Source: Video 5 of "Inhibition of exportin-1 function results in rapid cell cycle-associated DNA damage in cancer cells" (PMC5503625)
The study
The authors treat cultured human cells with selinexor, a drug that covalently binds the nuclear export receptor exportin-1 (XPO1), and ask how DNA integrity, cell-cycle stage and cell fate are related.

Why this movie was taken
It is an example from live tracking of single HT-1080 fibrosarcoma cells given 1 µM selinexor. The cells stably express two reporters. mCherry-BP1-2 (red) is a 53BP1 fragment that localizes to DNA double-strand breaks, where it appears as bright puncta. mAG-hGem(1/110) (green) is a FUCCI probe that accumulates in S/G2-phase; absence of green is scored as G1-phase. Single panel, both colours overlaid, widefield fluorescence, 20X objective, one frame every 10 min. The printed clock (hours:minutes) runs from 00:10 to 32:30, probably time after drug addition. No scale bar is visible in the first and last frames.

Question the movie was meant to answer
Do red damage foci appear in the tracked cell, at what cell-cycle stage, do they change over time, and what becomes of the cell?

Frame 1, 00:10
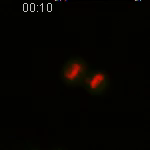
An HT-1080 fibrosarcoma cell is finishing mitosis, probably in late anaphase or telophase: the 53BP1 reporter outlines two compact, roughly parallel chromosome masses that have moved apart, one for each future daughter. Because the whole of each mass is labelled, the signal at this stage probably reports the reporter's association with condensed chromatin, not double-strand breaks. Discrete puncta can only be scored once the nuclei re-form. A faint patch of reporter lies between the masses beside one of them; it could be lagging chromatin or diffuse protein, and this frame cannot decide.

The geminin reporter is only a weak haze around the chromosomes. That fits its known biology: it builds up through S/G2, then APC/C-driven ubiquitination sends it to the proteasome from late mitosis into G1. Both daughters should therefore start in G1.

In interphase cells, XPO1 works with RanGTP to carry proteins bearing export signals, including p53, out through nuclear pores. Selinexor blocks it by binding its cargo groove covalently at a cysteine, trapping cargo in the nucleus. If the clock starts at drug addition, this division began before the drug could do much, so the daughters will live their entire first G1 under export block. The test is whether they acquire damage foci, enter S phase, arrest or die.

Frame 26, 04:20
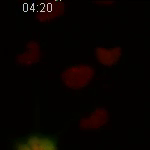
Both daughters have left mitosis and entered G1. By 00:50 their chromatin has rounded into nuclei, and the nucleus kept in the centre, one of the daughters, then roughly doubles in area as chromatin decondenses and import refills it. Its 53BP1 reporter dims to an even nucleoplasmic pool while the total signal holds steady, consistent with release from condensed chromosomes and dilution. Geminin stays undetectable, consistent with continued APC/C-Cdh1 activity.

Small reporter-positive, geminin-negative bodies lie beside both daughters from about 00:50 to 02:00, and the central nucleus keeps one at its margin until about 03:20. They are probably micronuclei from lagging chromatin, which favours that reading of the faint patch at 00:10, though continuity is unproven. A weak 53BP1 punctum appears near the central nucleus's edge at about 03:10 and is still there, dimmer, at 04:20. It is only about one and a half times as bright as the surrounding nucleoplasm, so damage signalling has probably begun but is slight.

A geminin-positive neighbour with a strongly lobed nucleus is scored S/G2, so geminin's absence in the daughters is not a detection failure. Its lobing probably reflects an earlier faulty mitosis.

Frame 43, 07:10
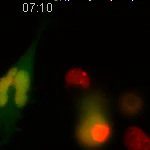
The tracked daughter now carries sustained 53BP1 foci while geminin remains at or barely above background, so this damage signal arises in G1. The weak edge punctum brightens from 04:30, and by 05:00 there are clear foci on the same side of the nucleus that persist in every frame; by 07:10 there is one bright focus and a weaker one. The earlier faint punctum was therefore probably a site still forming, not one being repaired.

In other work, 53BP1 binds chromatin marked by H4K20 methylation and RNF168-dependent H2A ubiquitination (PMC5751214), where it favours end-joining. These foci could be fresh breaks or nuclear bodies shielding under-replicated DNA inherited through mitosis, so their cause, including selinexor, remains open.

The nucleus also shrinks by about a third in projected area and becomes indented, probably from cytoskeletal pressure. This concentrates its diffuse reporter, but the total signal also rises by about 40%, so more reporter probably accumulates too. The small geminin-negative body beneath it recurs until 06:30, supporting a micronucleus.

A geminin-positive neighbour has a large multilobed nucleus. Compact, intensely double-positive cells pass nearby between 06:40 and 07:10, either mitotic or dying.

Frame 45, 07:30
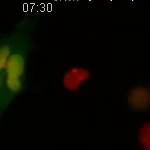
The tracked nucleus is turning within its cell and carrying its damage focus with it. Between 07:10 and 07:30 the bright 53BP1 focus swings by roughly 60 degrees around the nucleus, and the indentation and a faint reporter-positive body at the nuclear margin shift in the same direction. This shared motion argues that it is the same focus, still unresolved, rather than one site being repaired while another forms. The weaker focus is now only a vague brightening near the indentation, so it may be dispersing or out of focus.

In other cells, such turning is driven by microtubule motors and actin pulling on the nuclear envelope through LINC complexes; here the force is not visible. Because the small body turns too, it is probably a bleb or micronucleus held close to the nucleus.

Geminin is at most a trace, about 5% of the 53BP1 signal against 1-3% in G1 neighbours, so S-phase entry cannot yet be called. The compact double-positive neighbour is gone by 07:20, which suits a rounded, loosely attached cell, but its fate is unknown.

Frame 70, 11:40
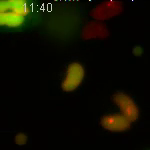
The tracked daughter leaves G1 and enters S phase, despite the export inhibitor and still carrying damage foci. Geminin is detectable above the G1 neighbours from about 07:40, clear by 08:20 and rises steadily through 11:40, implying that APC/C-Cdh1 has shut off, probably through CDK2 and Emi1, so the probe is no longer degraded. G1 therefore lasted about seven and a half hours. Untreated HT1080 cells average 4-6 hours in G1, while many cells born in selinexor stay there far longer (PMC4585873), so neither the foci nor any trapped p53 imposed a lasting arrest here.

The 53BP1 foci outlast this switch: they are bright until 08:50, fade sharply over the next half hour, and are absent when the nucleus is again sharply focused at 10:10. This order suits G1 nuclear bodies, which in other cells resolve once S phase begins and inherited lesions are processed; repaired breaks remain possible. Masking by geminin is unlikely, because the nucleus's 53BP1 signal stays as strong while becoming smooth, and two touching geminin-positive nuclei nearby keep bright foci from 10:20 to 11:40. S/G2 entry therefore does not always clear them.

The small body recurs faintly at 08:10 and perhaps 09:30, separate from the nucleus, favouring a micronucleus over a bleb.

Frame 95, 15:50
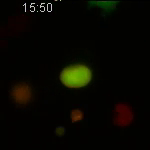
The tracked daughter is progressing through S phase, possibly into G2, with no sign of the arrest or death that the export block might have caused. Geminin accumulates steadily and now dominates the nucleus, so APC/C-Cdh1 has remained off for about eight hours; the probe cannot separate S from G2.

No bright 53BP1 focus returns from 12:20 to 15:50: only a thin brightening at the nuclear margin around 12:40-12:50 stands slightly above the background texture. The nucleus's total 53BP1 signal has not fallen, and in another selinexor-treated cell of this study foci stay visible in a nucleus with similar geminin. Lasting resolution of the G1 lesions is therefore more likely than masking or a brief loss of focus, although very weak foci could be missed. Geminin-negative neighbours still show puncta at 12:20 and 13:00.

The nucleus keeps its indentation until 14:30, then becomes a broader, smooth oval by 15:10, about a third larger in area. Replication and import probably enlarge it, while relaxed cytoskeletal pressure or turning could explain the lost notch.

Small double-positive bodies drift past, one close beneath the nucleus at 15:10 but well away by 15:50. These are probably cell remnants. They carry geminin, unlike the small bodies beside the nucleus in G1, so they do not argue against the micronucleus reading.

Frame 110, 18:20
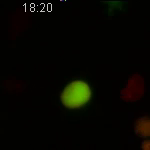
The tracked daughter remains in S/G2, probably approaching or already in G2, nearly eleven hours after geminin became detectable. Geminin fills the nucleus throughout and gains slightly over the 53BP1 reporter, implying that APC/C-Cdh1 is still off. It stays confined within a smooth nuclear outline, with no condensed chromosomes, so the cell has not entered mitosis. Untreated HT1080 cells spend about nine hours geminin-positive before mitosis (PMC4585873), so this cell is already somewhat slow.

No distinct 53BP1 focus returns: the nuclear 53BP1 signal is smooth, extending the apparently focus-free period, though very weak foci could be missed. The oval nucleus swings its long axis and becomes rounder by 17:50-18:20, perhaps because the cell is thickening or flattening forces are easing. It also shifts relative to its neighbours between those times, so the cell remains mobile.

A neighbour stays geminin-negative, scored G1, while its nucleus repeatedly bends and becomes notched, consistent with changing cytoskeletal forces. Blurred double-positive bodies move past the tracked nucleus, supporting loosely attached or floating cells or remnants, probably dying.

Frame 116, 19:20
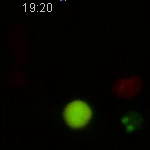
The tracked daughter stays in S/G2, probably G2, more than eleven hours after geminin became detectable. Geminin still fills a smooth-edged nucleus and rises slowly, by about 10% in the hour, so APC/C-Cdh1 remains off, and no condensed chromosomes mark mitotic entry. The nucleus's long axis swings progressively in one direction until 19:10, consistent with turning, though without a focus as landmark reshaping could mimic it. From 18:40 the nucleus also travels steadily past its neighbours, so the cell is still motile, and it is nearly circular by 19:20. That may be early rounding before mitosis, but a thicker, less flattened cell in G2 delay would look the same.

No 53BP1 focus is evident in it. The geminin-negative neighbour, scored G1, loses its notch and shows a clearer 53BP1 punctum at 19:20, so foci remain detectable in G1.

A body with geminin concentrated in a few clumps, seen nearby from 19:00 to 19:20, resembles a fragmented, probably apoptotic cell; its origin is unknown.

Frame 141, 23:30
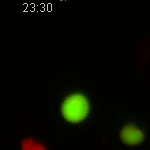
The tracked daughter remains in S/G2 with APC/C-Cdh1 off, almost sixteen hours after geminin became detectable. Geminin rises steadily from 19:20 to about 22:00, by roughly a quarter in total, while the nucleus stays about the same size and its 53BP1 signal barely changes, so continued synthesis without degradation explains this better than nuclear shrinkage or thickening. From about 22:10 it reaches the top of the display range, so any later rise is hidden. The smooth outline shows no condensed chromosomes, and geminin never drops, so the cell has not divided.

The near-circular shape at 19:20 was therefore not imminent mitotic rounding: the nucleus alternates between rounder and more oval forms for four more hours. A prolonged S phase or G2 delay is now likely, because untreated HT1080 cells average about nine hours geminin-positive before mitosis (PMC4585873). Replication stress or checkpoint signalling, perhaps aided by trapped p53, could slow it, but nothing here reports the cause.

No 53BP1 focus is distinguishable in the smooth nuclear signal. The geminin-negative neighbour still shows a focus at 20:40 before leaving view, so G1 damage signalling can persist without the tracked cell's resolution.

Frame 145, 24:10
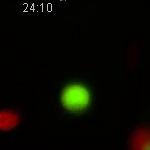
The tracked daughter stays in S/G2 with APC/C-Cdh1 off, now about sixteen and a half hours after geminin became detectable, nearly twice the average for untreated HT1080 cells (PMC4585873), which adds to the case for a prolonged S phase or G2 delay. Geminin stays at the top of the display range, so a further rise could not be seen, and it remains confined to the nucleus. At nuclear envelope breakdown it would spread through the cell, so mitosis has not clearly begun.

The nucleus changes from a slightly elongated oval at 23:40 to a rounder form by 24:00. By 24:10 one margin is dimmer and softer, perhaps because the nucleus is tilted, uneven in thickness or partly out of focus. Early cell rounding is possible, but similar rounding has already reversed. No 53BP1 focus is distinguishable in the smooth nuclear signal.

A geminin-negative neighbour, scored G1, migrates past with mottled 53BP1 signal but no clear sustained focus, while the geminin-positive neighbour moves out of view. Cells thus remain motile under export block.

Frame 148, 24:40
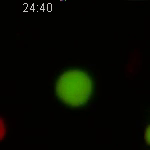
The tracked daughter has probably entered mitosis, so the S/G2 delay was not a permanent arrest. Between 24:10 and 24:20, geminin escapes its sharply bounded nucleus into a wider area, consistent with nuclear envelope breakdown. 53BP1 reporter is still relatively enriched in the centre at 24:20, then spreads too. An angular corner at 24:20 is retracted by 24:30, and by 24:40 a larger, nearly circular cell is filled by both reporters, as expected of mitotic rounding.

Geminin's dimming fits dilution into the whole cell; its persistence suggests APC/C has not yet cleared it. No chromosome figure is visible: in other cells, mitotic kinases keep 53BP1 off chromatin until late mitosis, so the diffuse reporter cannot show DNA damage now. Rounding before death would look similar; chromosome separation would settle it.

The softened margin at 24:10, which I read as tilt or focus, may have been the start of mitotic entry. A geminin-negative G1 neighbour shows small 53BP1 puncta at 24:20.

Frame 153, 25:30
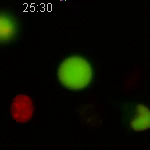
The tracked cell is still rounded, probably held before anaphase, with APC/C not yet clearing geminin about 70 minutes after the apparent nuclear envelope breakdown. Both reporters fill the nearly circular cell throughout, and geminin brightens modestly from 25:10 as the outline shrinks slightly. A taller, more compact cell would give a brighter widefield signal without new protein, so this need not mean further synthesis.

In other cells, unattached kinetochores sustain the spindle assembly checkpoint, which restrains APC/C-Cdc20. This could explain the persistence of geminin, but neither chromosomes nor spindle are visible. No elongation or furrow marks division. The smooth outline lacks blebs or fragments, which favours mitosis, though rounding before death remains possible.

The geminin-negative G1 neighbour has mottled 53BP1 signal with small, weak puncta at 25:30. A geminin-positive neighbour has an indented nucleus beside a faint geminin haze, possibly its cytoplasm, suggesting incomplete nuclear retention or leakage.

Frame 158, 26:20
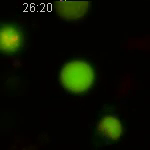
The tracked cell probably remains held before anaphase, now about two hours after the apparent nuclear envelope breakdown, with APC/C still not clearing geminin. Both reporters fill a smooth, rounded cell that neither elongates nor furrows, and geminin shows no sustained loss. Untreated HT1080 cells average about one hour in mitosis and selinexor-treated ones about two (PMC4585873), so this looks delayed, probably by the spindle checkpoint. In other cells, XPO1 brings RanGAP1-RanBP2 to kinetochores and blocking its cargo groove with leptomycin B prevents this (PMC12246119), so selinexor could contribute directly; inherited DNA damage is another possibility. The absence of blebs or fragments still argues against overt apoptosis.

The geminin-positive neighbour's nucleus changes from a crescent to a more compact form. Until 26:00 its geminin haze stays on the concave side as the nucleus reorients, which supports cytoplasm pressing against the nucleus. Two rounded, double-positive cells are also in view. One, at the edge since 25:30, concentrates 53BP1 reporter in central clumps inside a geminin halo, suggesting compacted chromatin, perhaps in a dying cell. The other enters only at 26:20 and is evenly filled, perhaps mitotic. The G1 neighbour leaves, so its puncta cannot be followed.

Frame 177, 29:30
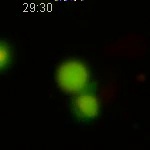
The tracked cell probably remains arrested in mitosis, now about five hours after the apparent nuclear envelope breakdown, which turns the suspected delay into a strong one. It stays a smooth, rounded cell filled by both reporters, with no furrow, daughter nuclei or blebs at any point. Most of its geminin persists, which suggests that the spindle checkpoint still restrains APC/C-Cdc20. From about 26:30, however, geminin falls slowly and steadily, losing nearly a fifth relative to the 53BP1 reporter by 29:20 while the 53BP1 total holds. Geminin-positive neighbours show no such fall, so bleaching or focus does not explain it; slow proteolysis leaking through the checkpoint, or weaker synthesis in mitosis, probably does. In other cells, cyclin B1 is degraded in this way during prolonged arrest, which can lead to slippage (PMC7098889). Arrest this long often ends in death or slippage; neither is visible yet.

A geminin-positive cell, probably the neighbour last seen at the edge of view, migrates in rapidly between 29:00 and 29:30 and reaches the tracked cell. Its geminin haze surrounds the nucleus and extends into an angular protrusion, which strengthens the reading of cytoplasmic geminin despite export block and argues for incomplete import or nuclear leakage.

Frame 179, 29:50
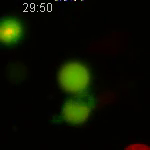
The tracked cell probably remains held in mitosis, about five and a half hours after the apparent nuclear envelope breakdown. It stays smooth and round, with both reporters throughout and no furrow, daughter nuclei or blebs. Geminin continues its slow loss relative to the 53BP1 reporter, now about a quarter below its level early in mitosis, so APC/C activity is probably leaking but there is no abrupt release or mitotic exit.

The geminin-positive neighbour remodels quickly while staying beside it. Its angular protrusion is gone by 29:40, when the cell is more compact; by 29:50 it extends cytoplasm toward the tracked cell and a thin process on the far side. Rho GTPase-controlled actin and myosin probably drive this. Its nucleus is notched on the side facing the tracked cell, where geminin haze fills the concavity, further supporting cytoplasmic geminin.

The rounded cell that has hovered at the edge since 25:30 drifts fully into view, still with 53BP1 reporter concentrated centrally inside a geminin halo. This lasting clumped pattern differs from the tracked cell's diffuse one and could mean compacted chromatin in a dying cell, though mitosis is possible. A geminin-negative nucleus, scored G1, also enters.

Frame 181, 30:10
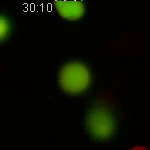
The geminin-positive neighbour has rounded up and may be entering mitosis, while the tracked cell probably stays arrested there, nearly six hours after its apparent nuclear envelope breakdown. By 30:00 the neighbour has withdrawn its processes and pulled away from the tracked cell, with its nucleus off-centre inside a geminin halo. By 30:10 the nuclear edge is blurred and dimmer geminin fills an oval cell, with both reporters still somewhat enriched at one end. This resembles the tracked cell at 24:20 and fits envelope breakdown with dilution. However, this cell already had cytoplasmic geminin, so contraction with loss of focus, or early death, could look similar.

The tracked cell remains smooth and round, without furrow or blebs. Its slow geminin loss continues and is now about 30% relative to the 53BP1 reporter since early mitosis, which fits leaking APC/C activity rather than full activation. Another nucleus with strong, well-confined geminin enters view, so leakage from the nucleus is not universal under export block.

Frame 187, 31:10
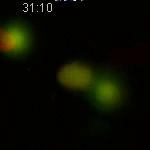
The tracked cell is probably leaving its long mitotic arrest, nearly seven hours after apparent nuclear envelope breakdown. It stays round until about 30:40; then the slow loss of geminin relative to the 53BP1 reporter becomes several times faster, and by 31:10 the cell is oval. Neighbouring cells keep strong geminin and its own 53BP1 signal persists, so selective proteolysis explains this better than bleaching. APC/C has probably been released from checkpoint restraint and is sending geminin to the proteasome, and the gradual decline since about 26:30 was probably slow leakage of that activity. Elongation suits anaphase, but with neither a furrow nor separated chromatin masses visible, slippage without division remains possible; there are no blebs to indicate death.

The rounded neighbour, if it is the same cell that appears beside the tracked cell at 30:50, has moved abruptly, as a loosely attached cell could. Its core is again enriched in both reporters within a geminin halo at 31:10, which weakens my suggestion that its envelope broke down at 30:10.

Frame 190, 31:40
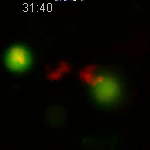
The tracked cell completes anaphase and divides its chromatin after about seven hours in mitosis, which rules out slippage without segregation and death during the arrest. By 31:20 it has become two-lobed, probably through furrowing, as geminin fades further. By 31:30 geminin is essentially gone and the 53BP1 reporter marks two separated chromatin masses. This sequence fits APC/C activation, with separase freeing the sister chromatids. Falling CDK1 and PLK1 activity then probably lets the reporter rebind chromatin, so its sudden brightness is not evidence of new breaks.

Segregation looks faulty: a small reporter-positive fragment lies outside one mass at 31:30, and by 31:40 both masses are lobed and ragged. Lagging or missegregated chromosomes, probably from poor kinetochore attachment or cohesion fatigue during the long arrest, could leave lobed nuclei or micronuclei. Completed cytokinesis cannot be seen.

The neighbour touching one daughter retains geminin. Another rounded cell shows clumped 53BP1 reporter within strong geminin, perhaps dying.

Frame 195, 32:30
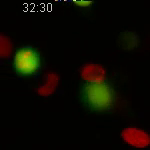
The tracked cell's two daughters re-form nuclei and enter G1, so after G1 damage foci, a slow S/G2 and about seven hours in mitosis, this cell's fate is division, though an abnormal one. Geminin is undetectable in both, consistent with APC/C-Cdh1 taking over. The ragged chromatin becomes more coherent by 32:00-32:20, probably as nuclear envelopes enclose it, and no separate fragment clearly persists, so I cannot confirm micronuclei.

The nuclei stay misshapen: one passes from two lobes through a U shape to a curved bean, and its sister has a dim centre with a brighter rim. Envelopes sealing around badly aligned chromosomes could give lobed or ring-like nuclei. Small bright spots at the sister's edge could be foci, but leftover condensed chromatin looks similar. A geminin-negative neighbour has a smooth oval nucleus, so misshaping is not universal.

Both geminin-rich rounded cells remain undivided, one with shifting 53BP1 clumps. The movie ends before the daughters' fate is known, and without untreated cells selinexor's role stays unproven.

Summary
HT-1080 cells switch cell-cycle phase by controlled proteolysis: APC/C destroys the geminin reporter from late mitosis through G1, and the reporter accumulates in S/G2. The 53BP1 reporter gathers at damaged chromatin in interphase. Selinexor should trap XPO1 cargo, including p53, in the nucleus, but the movie shows no cargo directly.

The tracked cell is born at 00:10 and spends about seven and a half hours in G1, with a weak 53BP1 punctum from 03:10 and bright foci from about 05:00. Geminin is detectable from about 07:40, so APC/C-Cdh1 has shut off; the foci fade after 08:50 and are gone by about 10:10. S/G2 lasts about sixteen and a half hours, against about nine in untreated HT1080 cells (PMC4585873). At 24:20 geminin spreads from the nucleus, and the cell then stays round for about seven hours, probably held by the spindle checkpoint. Geminin declines slowly from about 26:30 and fast after 30:40, and two ragged chromatin masses have separated by 31:30. At 32:30 the daughters are geminin-negative with misshapen nuclei. Completed cytokinesis is not visible.

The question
The movie answers most of it. Yes, 53BP1 foci appear in the tracked cell in G1: a weak punctum from 03:10 that persists and strengthens into clear foci by 05:00. They change: one focus turns with the nucleus (07:10–07:30), and all fade as geminin rises (08:50–10:10). The nuclear 53BP1 signal then stays smooth until mitosis, which fits repair or resolution during S/G2; masking by geminin is unlikely, since other geminin-positive nuclei show foci. The cell passes through a slow S/G2 and a long mitosis and divides abnormally (31:20–32:30), without lasting arrest or death.

Unclear points are whether the foci were breaks or G1 nuclear bodies, whether diffuse mitotic reporter hid later damage, whether spots in the new daughters are foci, and what becomes of them. One cell without an untreated control cannot show that selinexor caused any of this.

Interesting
1. The cell stays round for about seven hours (24:20–31:20), then segregates chromatin raggedly. Mitosis averages about one hour in untreated HT1080 cells and two in selinexor (PMC4585873), and another selinexor-treated cell of this study stays round for about three and a half. XPO1 inhibition may disturb kinetochore attachment, or inherited DNA damage may be responsible. I am sure of the delay, unsure of the cause. Geminin leaks away slowly for four hours before the fast drop, so the checkpoint may have been weakening. Test: image labelled chromosomes and kinetochores with selinexor, using untreated and drug-resistant XPO1-C528S cells, and add an MPS1 inhibitor to ask whether the checkpoint sustains the hold.

2. G1 foci disappear around S-phase entry, while two geminin-positive neighbours keep theirs (10:20–12:10). Inherited under-replicated DNA may be resolved in S phase in some cells only. I am fairly sure of the timing, since the total 53BP1 signal does not fall as the foci vanish. Test: add a PCNA reporter to time S phase, and stain for γH2AX and RIF1.

3. A geminin-positive neighbour shows geminin haze around its nucleus and into its protrusions (25:30–29:50), despite export block. Its nuclear envelope may leak, or import may be impaired. I am moderately sure the haze is cytoplasmic; an earlier multilobed neighbour shows the same (03:00–07:30). Test: co-express an NLS reporter and cGAS, and measure recovery after photobleaching.

